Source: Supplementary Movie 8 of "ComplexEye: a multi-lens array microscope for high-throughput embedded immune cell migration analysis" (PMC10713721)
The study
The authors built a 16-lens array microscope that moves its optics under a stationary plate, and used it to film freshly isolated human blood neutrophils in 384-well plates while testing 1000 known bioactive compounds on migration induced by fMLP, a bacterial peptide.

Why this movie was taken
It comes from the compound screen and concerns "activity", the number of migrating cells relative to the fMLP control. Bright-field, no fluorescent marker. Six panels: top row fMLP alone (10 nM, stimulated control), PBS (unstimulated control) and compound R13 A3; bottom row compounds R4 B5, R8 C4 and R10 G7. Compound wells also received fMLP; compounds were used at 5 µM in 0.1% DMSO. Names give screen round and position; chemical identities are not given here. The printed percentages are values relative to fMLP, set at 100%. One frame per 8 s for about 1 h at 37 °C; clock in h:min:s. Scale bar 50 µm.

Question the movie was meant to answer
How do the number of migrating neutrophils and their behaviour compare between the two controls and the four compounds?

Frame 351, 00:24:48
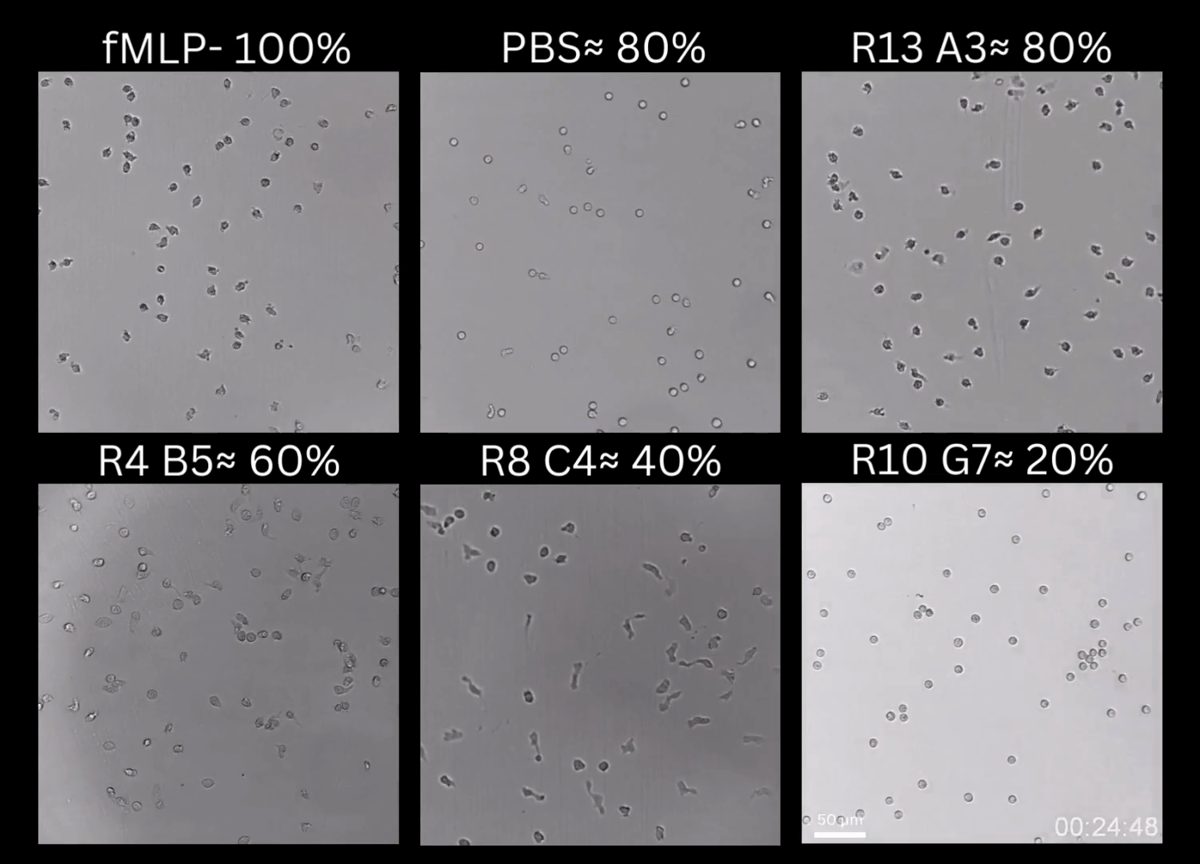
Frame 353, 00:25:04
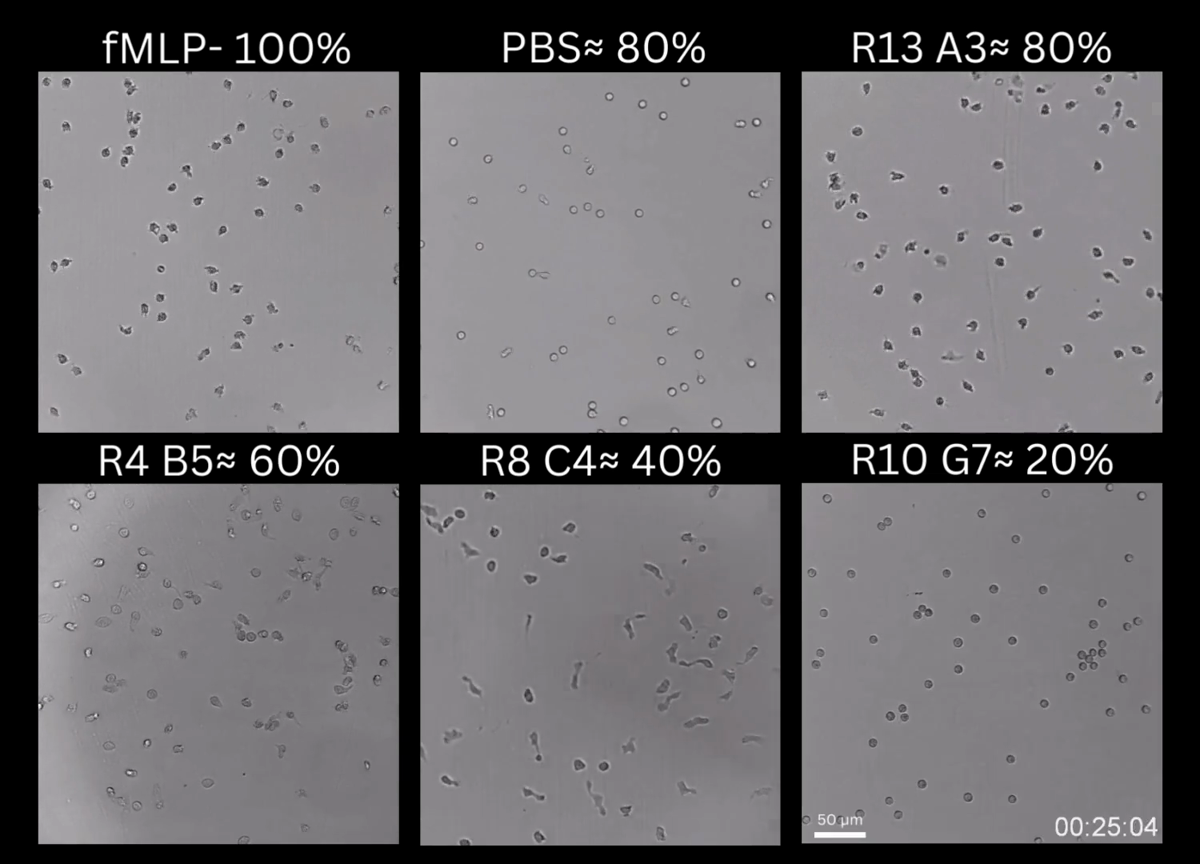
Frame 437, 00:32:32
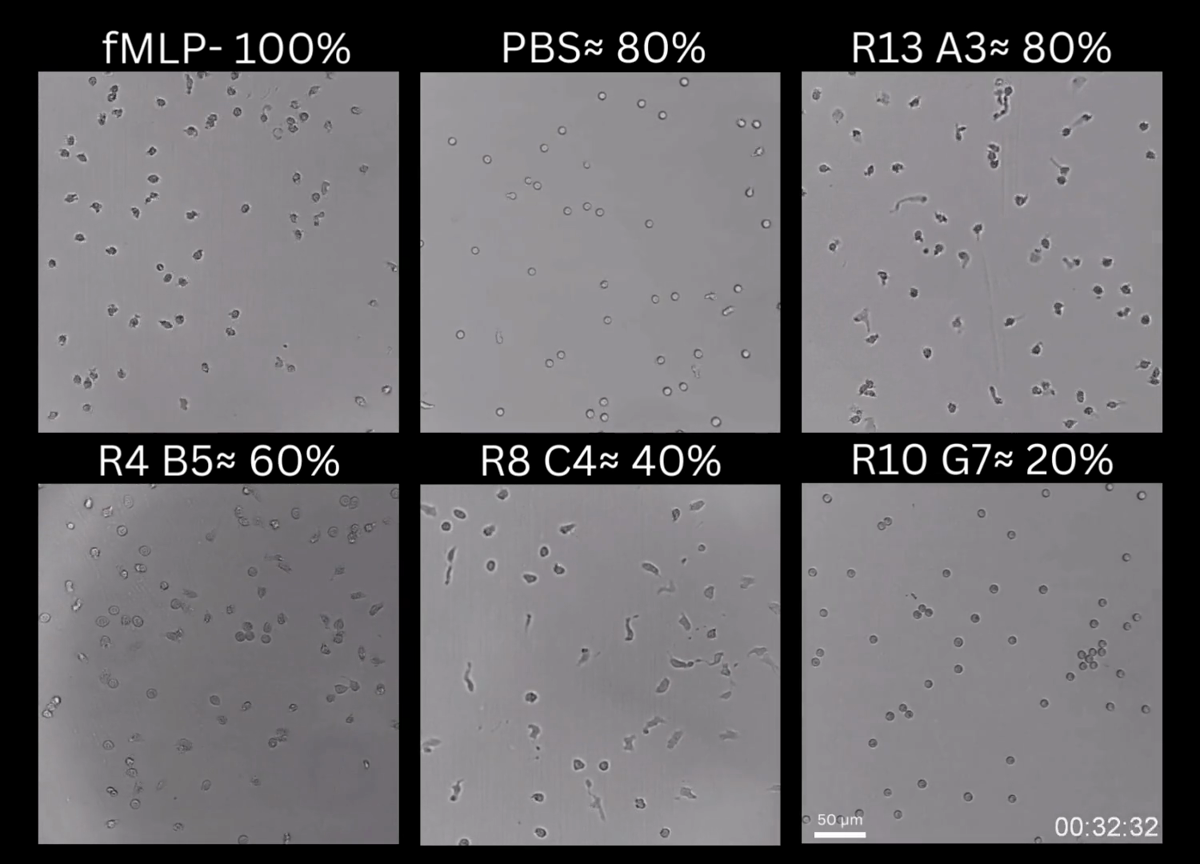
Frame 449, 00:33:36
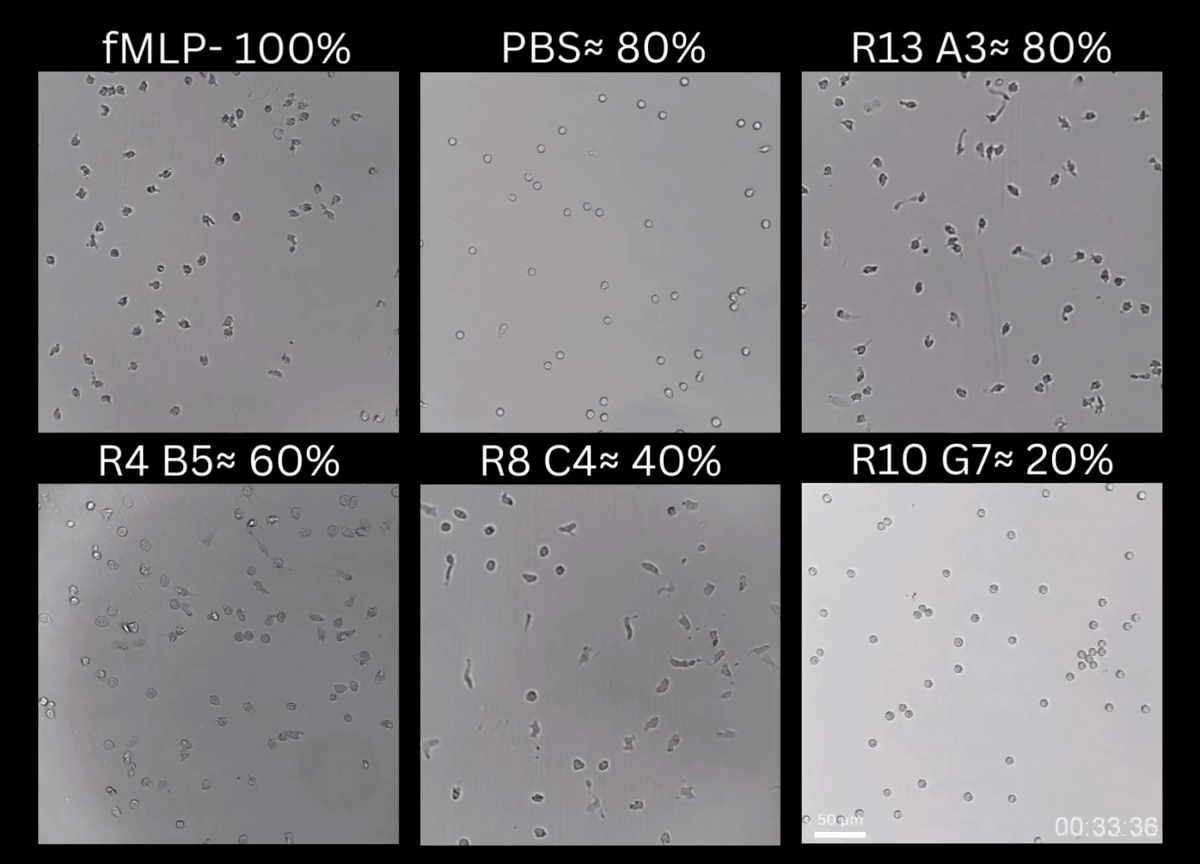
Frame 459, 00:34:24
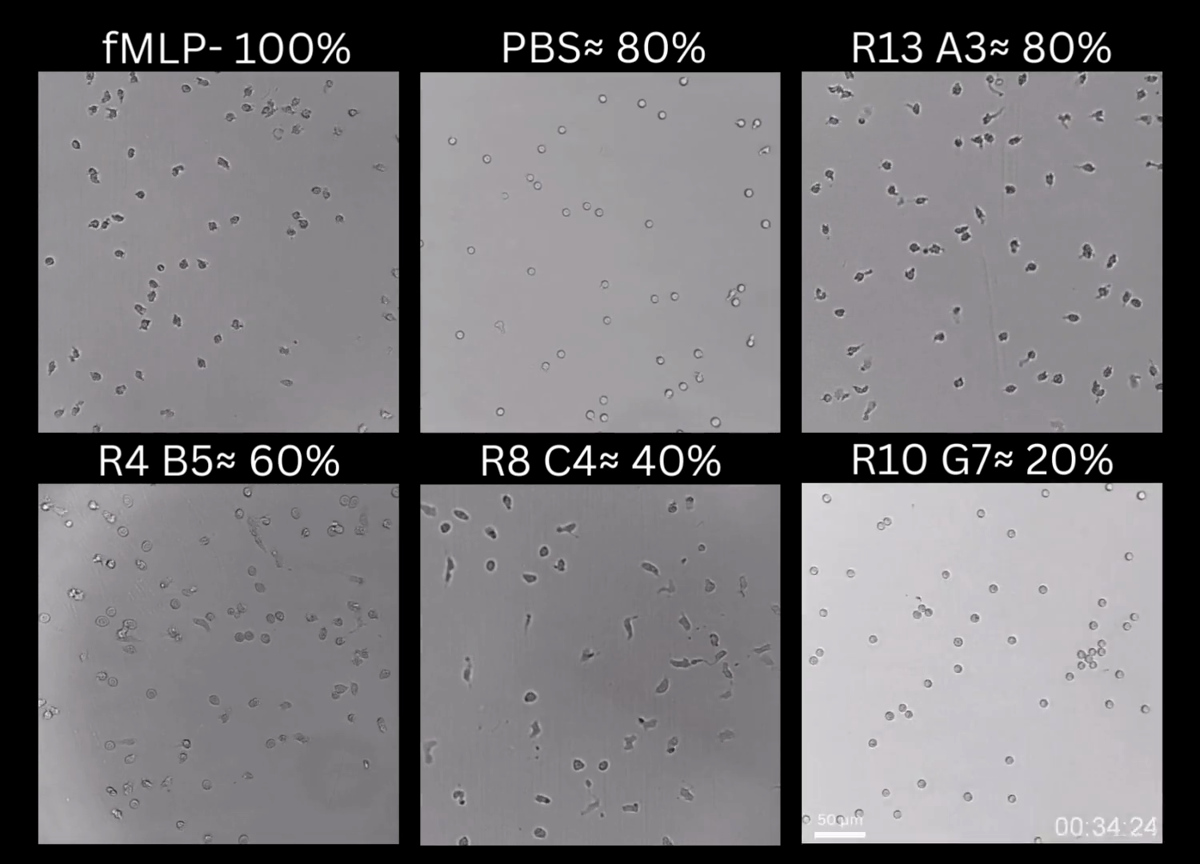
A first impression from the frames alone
R8 C4 neutrophils contract hard enough to tear off their own tails and leave fragments behind. Seen: from about 00:21 long, tailed cells pull their bodies away. The link thins and parts, and small dark pieces stay where the tail lay while the body gains little distance. In the close-up strip, the star-shaped cell and small pieces beside it hold their sites for many minutes. Established: inhibiting ROCK or myosin II elongates neutrophils, and uropods can detach as trails. Inference: the body contracts while the rear stays locked, so failed adhesion turnover (integrin recycling, calpain or talin cleavage, local RhoA) fits better than a general loss of contractility. Shedding tail pieces may be a second, costly way of releasing the rear. It may also add membrane fragments to the well that an activity count would miss.

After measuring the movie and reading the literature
Slowed neutrophils leave stuck tail pieces behind
In one compound-treated well, about 13 small pieces were left on the plate within an hour when neutrophils with stuck tails parted from their tail tips; whether the compound caused it is doubtful, because its slowing effect failed in both of the authors' repeat tests.

The main caution comes first. The compound in this well, R8 C4, cut speed to about 26% in the screen, but in two further donors cells ran at about 93% and 100%, and the authors class it as not confirmed. So what is seen belongs to one well and one recording; it cannot be assigned to the compound.

What is seen is clear. Neutrophils crawl by extending a front and peeling off the rear, the uropod. In this well about 13 pieces, from 17 detected compact tracks and about 40 cells, were left on the plate in an hour. Nearly all began as the anchored tip of a tail whose link thinned and parted. They look 2-3.5 µm wide, first last from about 18-22 min, and four of six followed stayed within about 1 µm; two shifted more. The same detector gave 0-2 compact tracks in each other well, none a convincing shed tail, though one fMLP particle of unknown origin was carried by a cell. Artificial spots were recovered well, least in R4 B5 (30 of 42). Summed crawling was about five times greater in fMLP, so the difference per distance is tens of fold, by crude linking. Against this, counts without the size limit do not separate the wells (20, 20 and 17 in R8 C4, R4 B5 and fMLP); the case rests on compact pieces and on seeing their births.

The first reader's explanation is only partly supported. A stuck rear is seen. Hard contraction is not: a front pulling on a stuck tail looks the same. One knob sprang back along its tether, leaving a small piece, so that one cell could retract. Adhesion molecules and myosin were not tested. Nor do bodies gain little distance: most ended about 25-40 µm from their piece, and one cell wandered back.

There is no independent repeat: Movie 9 shows the same recording. Long-tailed wells R5 A3 and R14 D2 mostly keep their tails attached.

The paper does not mention the pieces in passages read, but its Fig. 5d still shows them, and it names difficulty in de-adhering the uropod for R14 D2. Detached uropods left by fMLP-stimulated human neutrophils are published as neutrophil-derived trails. What remains is a well-documented instance of a known process, cause unknown. Repeats of R8 C4 in several donors beside DMSO+fMLP, scored for pieces, with β2-integrin blockade, would decide it.

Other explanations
1) Donor-, well- or dispensing-specific effect: now the leading reading of the cause, about 0.7. For: speed loss failed in 2 of 2 repeats; screen n=1; production residues made some wells in this screen unevaluable. The authors suggest donor-specific responses for compounds that failed. Against: slowing that fails need not mean shedding fails; not measured.
2) Weak RhoA/ROCK/myosin contraction with the front pulling: about 0.4, overlapping. For: inhibitors elongate neutrophils (PMC9630475; PMC3808352). Against: one recoiling knob.
3) Migrasome-like swellings on retraction fibres: about 0.1; size fits loosely (abstracts), but pieces form at the end of a thick tail.
4) Drifting debris or compression: about 0.03; births seen on tails, injected spots recovered; one track was indeed debris.
5) Dying cells: about 0.03; bodies keep crawling and reshaping.

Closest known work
Nearest: PMC7806483 (opened): human neutrophils given fMLP and other stimuli on fibronectin elongate their uropods, which detach and remain as 'neutrophil-derived trails', integrin-dependent. Same: cell, stimulus, detached uropod left behind. Differs: trails measured about 230 nm after isolation, pieces here look 2-3.5 µm; 1 µM fMLP and fibronectin. What is left as new: only that about 13 micrometre-sized pieces appeared in one poorly motile well while five other wells showed almost none.
PMC10431918 (opened): Pecam1-null mouse neutrophils stretch with stuck uropods, rescued by blocking integrin binding to matrix.
PMC9630475 (opened) and PMC3808352 (opened): uropod retraction defects with elongation; shedding not found in passages read.
PMC7617726, PMC11473597 (abstracts only): migrasomes.
One search for RARα ligands and neutrophil migration found no matching paper.

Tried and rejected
First counter (5-min medians) rejected: parts of slow ring-shaped cells counted as pieces; replaced by a compactness and clear-ring test with injections and galleries. Movie 9 rejected as a repeat: same recording. R5 A3's 15 compact tracks rejected as a second case after the gallery (that panel drifts about 8 px). An earlier draft gave 0.75 that the compound was the cause; dropped after Supplementary Fig. 7 was seen. Recoil as a force measure rejected: kept frames are about 11 s apart. Path comparison is crude linking, order of magnitude only.

